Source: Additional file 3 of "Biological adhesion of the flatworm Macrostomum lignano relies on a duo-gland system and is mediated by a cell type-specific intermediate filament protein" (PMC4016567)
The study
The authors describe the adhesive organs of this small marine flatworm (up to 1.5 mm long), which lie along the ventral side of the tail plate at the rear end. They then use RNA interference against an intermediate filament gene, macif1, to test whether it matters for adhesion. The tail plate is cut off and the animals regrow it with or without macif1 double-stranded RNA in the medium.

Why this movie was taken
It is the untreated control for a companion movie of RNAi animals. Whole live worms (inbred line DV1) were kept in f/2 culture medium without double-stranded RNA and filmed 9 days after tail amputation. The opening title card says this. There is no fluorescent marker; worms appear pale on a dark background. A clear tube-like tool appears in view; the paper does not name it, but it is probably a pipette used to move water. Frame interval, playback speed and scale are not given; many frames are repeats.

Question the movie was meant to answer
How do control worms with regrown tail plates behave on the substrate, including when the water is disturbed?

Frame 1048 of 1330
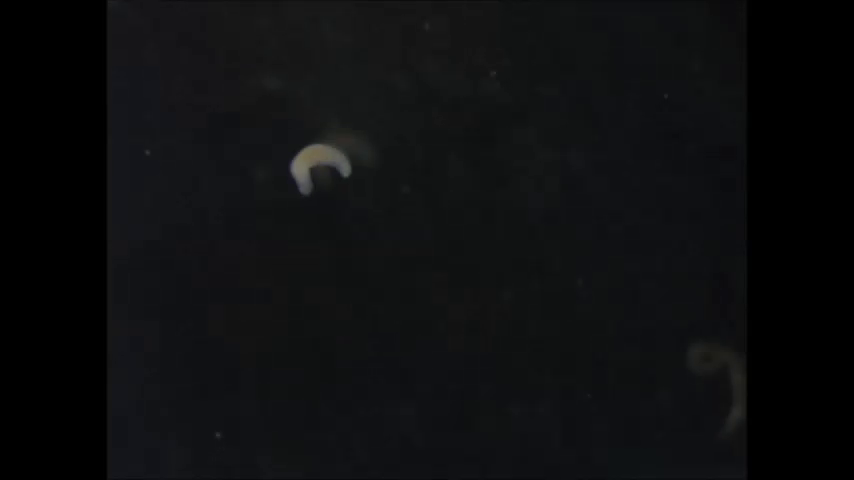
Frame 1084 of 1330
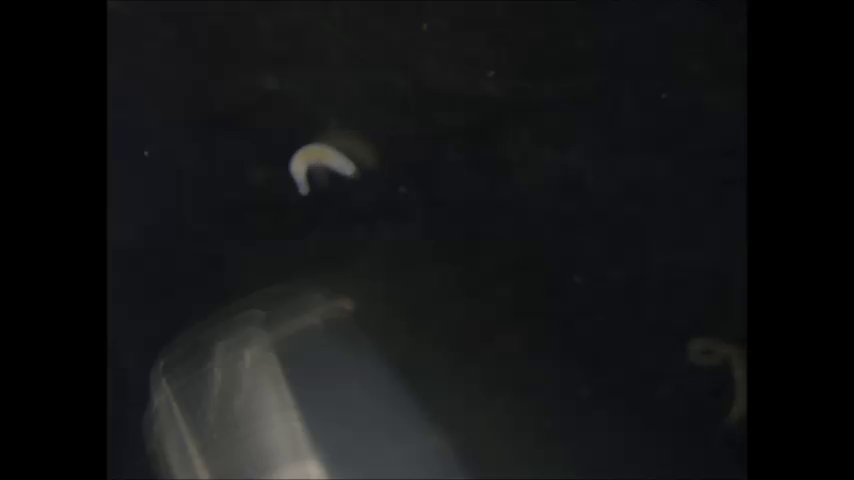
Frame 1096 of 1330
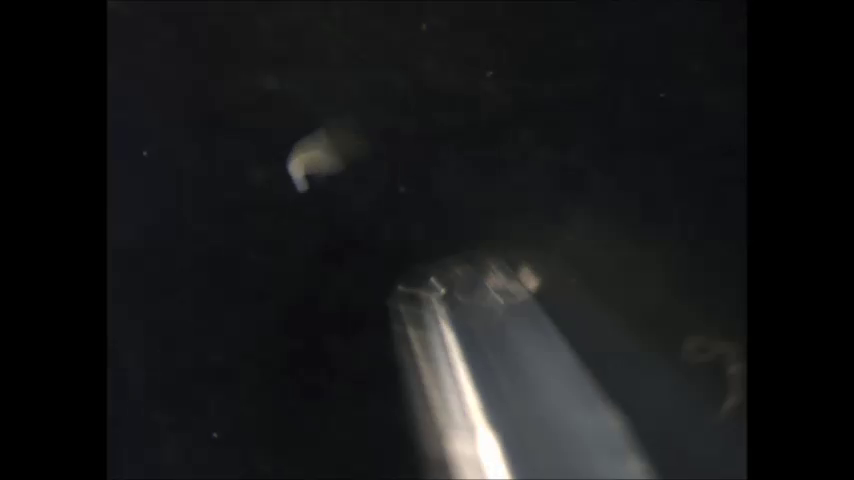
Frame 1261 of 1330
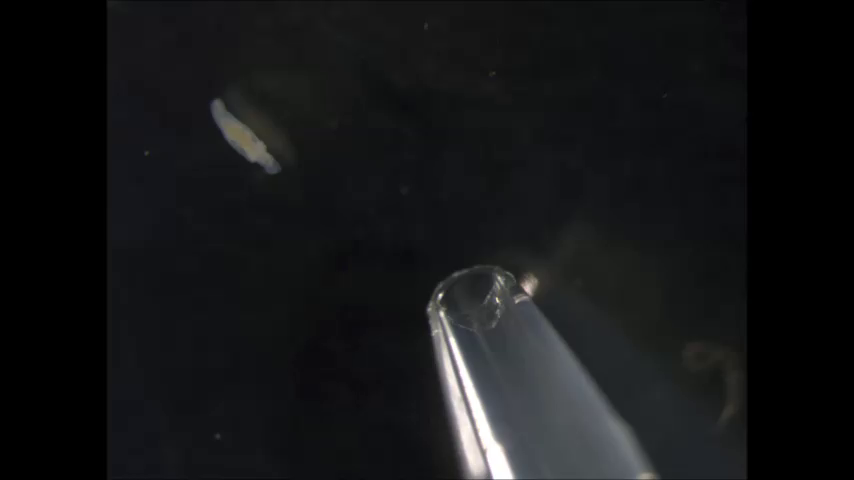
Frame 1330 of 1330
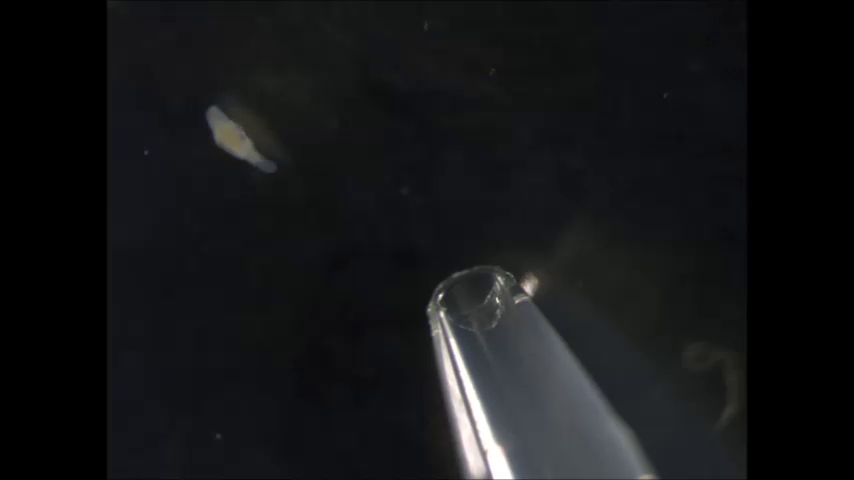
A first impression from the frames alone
Held tail jumps to a new site along the flow axis without the worm being lost. Seen: relative to the faint speck nearby, the pale tail lobe holds one spot within reading error from about 575 to 1103. By 1141 it sits nearly a body width away and does not return. The shift points roughly straight away from the tube mouth. Inference: alignment with the probable jet favours slip or partial peeling of the adhesive rim under drag, with very fast re-sticking or a subset of organs still holding. A self-chosen step would have no reason to follow that axis. The tube mouth also appears closer to the worm here than in the first placement, so this may show the load at which the regrown organs start to yield without failing outright.

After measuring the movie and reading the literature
Water pulse shifts worm's stuck tail once
In one flatworm, the regrown tail that had held one spot through earlier swings was pulled off it during the largest swing, and within one or two recorded frames was held again nearly a body width further on; this happened once.

Macrostomum holds on by a horseshoe of adhesive organs at the tail tip. Here one control worm with a regrown tail is challenged by what is probably a pipette jet. The first reader saw its tail change place. That is real, but it is one event in one worm, and the tests that would show its cause (flow, force, real time, footprints) cannot be run on this file.

I put the worm in the coordinates of a substrate speck. From 574 to 1123 it always covers nearly the same small patch while the body swings, with a slow creep of a few pixels. Frames with the body pointing the same way put the tail tip at (159,38) before, and at (142,20) at frame 1132: 25 px against a 27 px body width. That is neither rotation nor camera motion. The tail does not return. It is loose until about 1240, shifts again and settles 37 px from the first site.

Frame 1126 blends two moments. Subtracting the old pose leaves the body already thrown, still joined by a thin neck reaching the edge of the old site. By 1132 the tail has shortened to the body and the worm has not been carried off. So the swing came before the tail left, which argues against a free step made beforehand. This order rests on a single frame.

What let go cannot be told. Overload with peeling is my preferred reading; active release when pulled is a serious rival, since flatworms attach and release several times within a second and controls attach about eight times a minute. Several results go against a simple load account. Eight of eight earlier large swings left the site in place, including a large one at 565-574. The tube was as close or closer in parts of the first placement (about 190-220 px against 200, by eye). The second shift, at 1240-1246, had no large swing. In favour, the slip came with the largest jump of the 11 (82 px). Alignment with the jet does not decide it, because a stretched tail must retract towards a body already downstream.

RNAi worms in the companion movie never hold and are drawn into the tube, so they cannot show slipping. The source passages read and its adhesion plots do not mention the event. The nearest other paper scores flatworm adhesion under pipetted flow, but not tail displacement in the passages read.

It is a clear single event with a fairly ordinary explanation, worth filming fast from below with footprints stained.

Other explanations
1) Active release set off by the pulse, then normal re-attachment, about 35%. For: flatworms adhere and release several times within a second (source abstract); controls attach about 8 times a minute; the 1240-1246 shift looks self-made. Against: it coincides with the largest swing after a hold of over 500 file frames, and the tail still reached the old site when the body was already flung. Not excluded.
2) Partial peel with some organs never losing hold: a sub-case of the best explanation. A 25 px shift exceeds the common pinned patch (about 10 x 20 px), so an organ left at the old place would need a strongly stretched tail. Not resolved.
3) Held by a mucus or glue thread from the old site, about 5%. For: loose tip in 1132-1240. Against: no thread seen; firm hold further on.
4) Rotation, fold or camera artefact, about 3%. Against: matched orientations, two specks.
5) Self-chosen step before the swing, about 2%. Against: frame 1126.

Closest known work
Nearest opened: PMC4016567 (source). Same worms, same movie; voluntary attachment and release, a few organs per adhesion, RNAi worms failing under current. Left as new: one control tail that changes site during a swing without the worm being lost.
PMC6745481 (passages opened): Minona ileanae, adhesion scored with pipetted flow or shaking; nearly the same test, but no site shift in the passages read.
PMC6410801 (passages opened): M. lignano glue proteins, footprints, chemical release model; no forced displacement in the passages read.
PMC8621496, PMC4890501 (passages opened): organ morphology and regeneration.
PMC5046945, PMC3708932 (search results only, not opened): shear and peeling in insect pads; reversible adhesion in barnacle cyprids.

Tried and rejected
First speck tracker locked on the picture edge, redone; an earlier speck reading used wrong coordinates. Axis tips in folded frames (607, 1156, 1162) pick the wrong body end and were not used. Pivot-only account rejected by matched orientation. "Tube closer" checked and dropped. Swing size alone as the cause is weakened by 565-574. RNAi worms were sucked in and blown out of the tube, so they are not an equal-load control. Not run because impossible here: flow speed, force, real frame time, footprints, uncut worms.

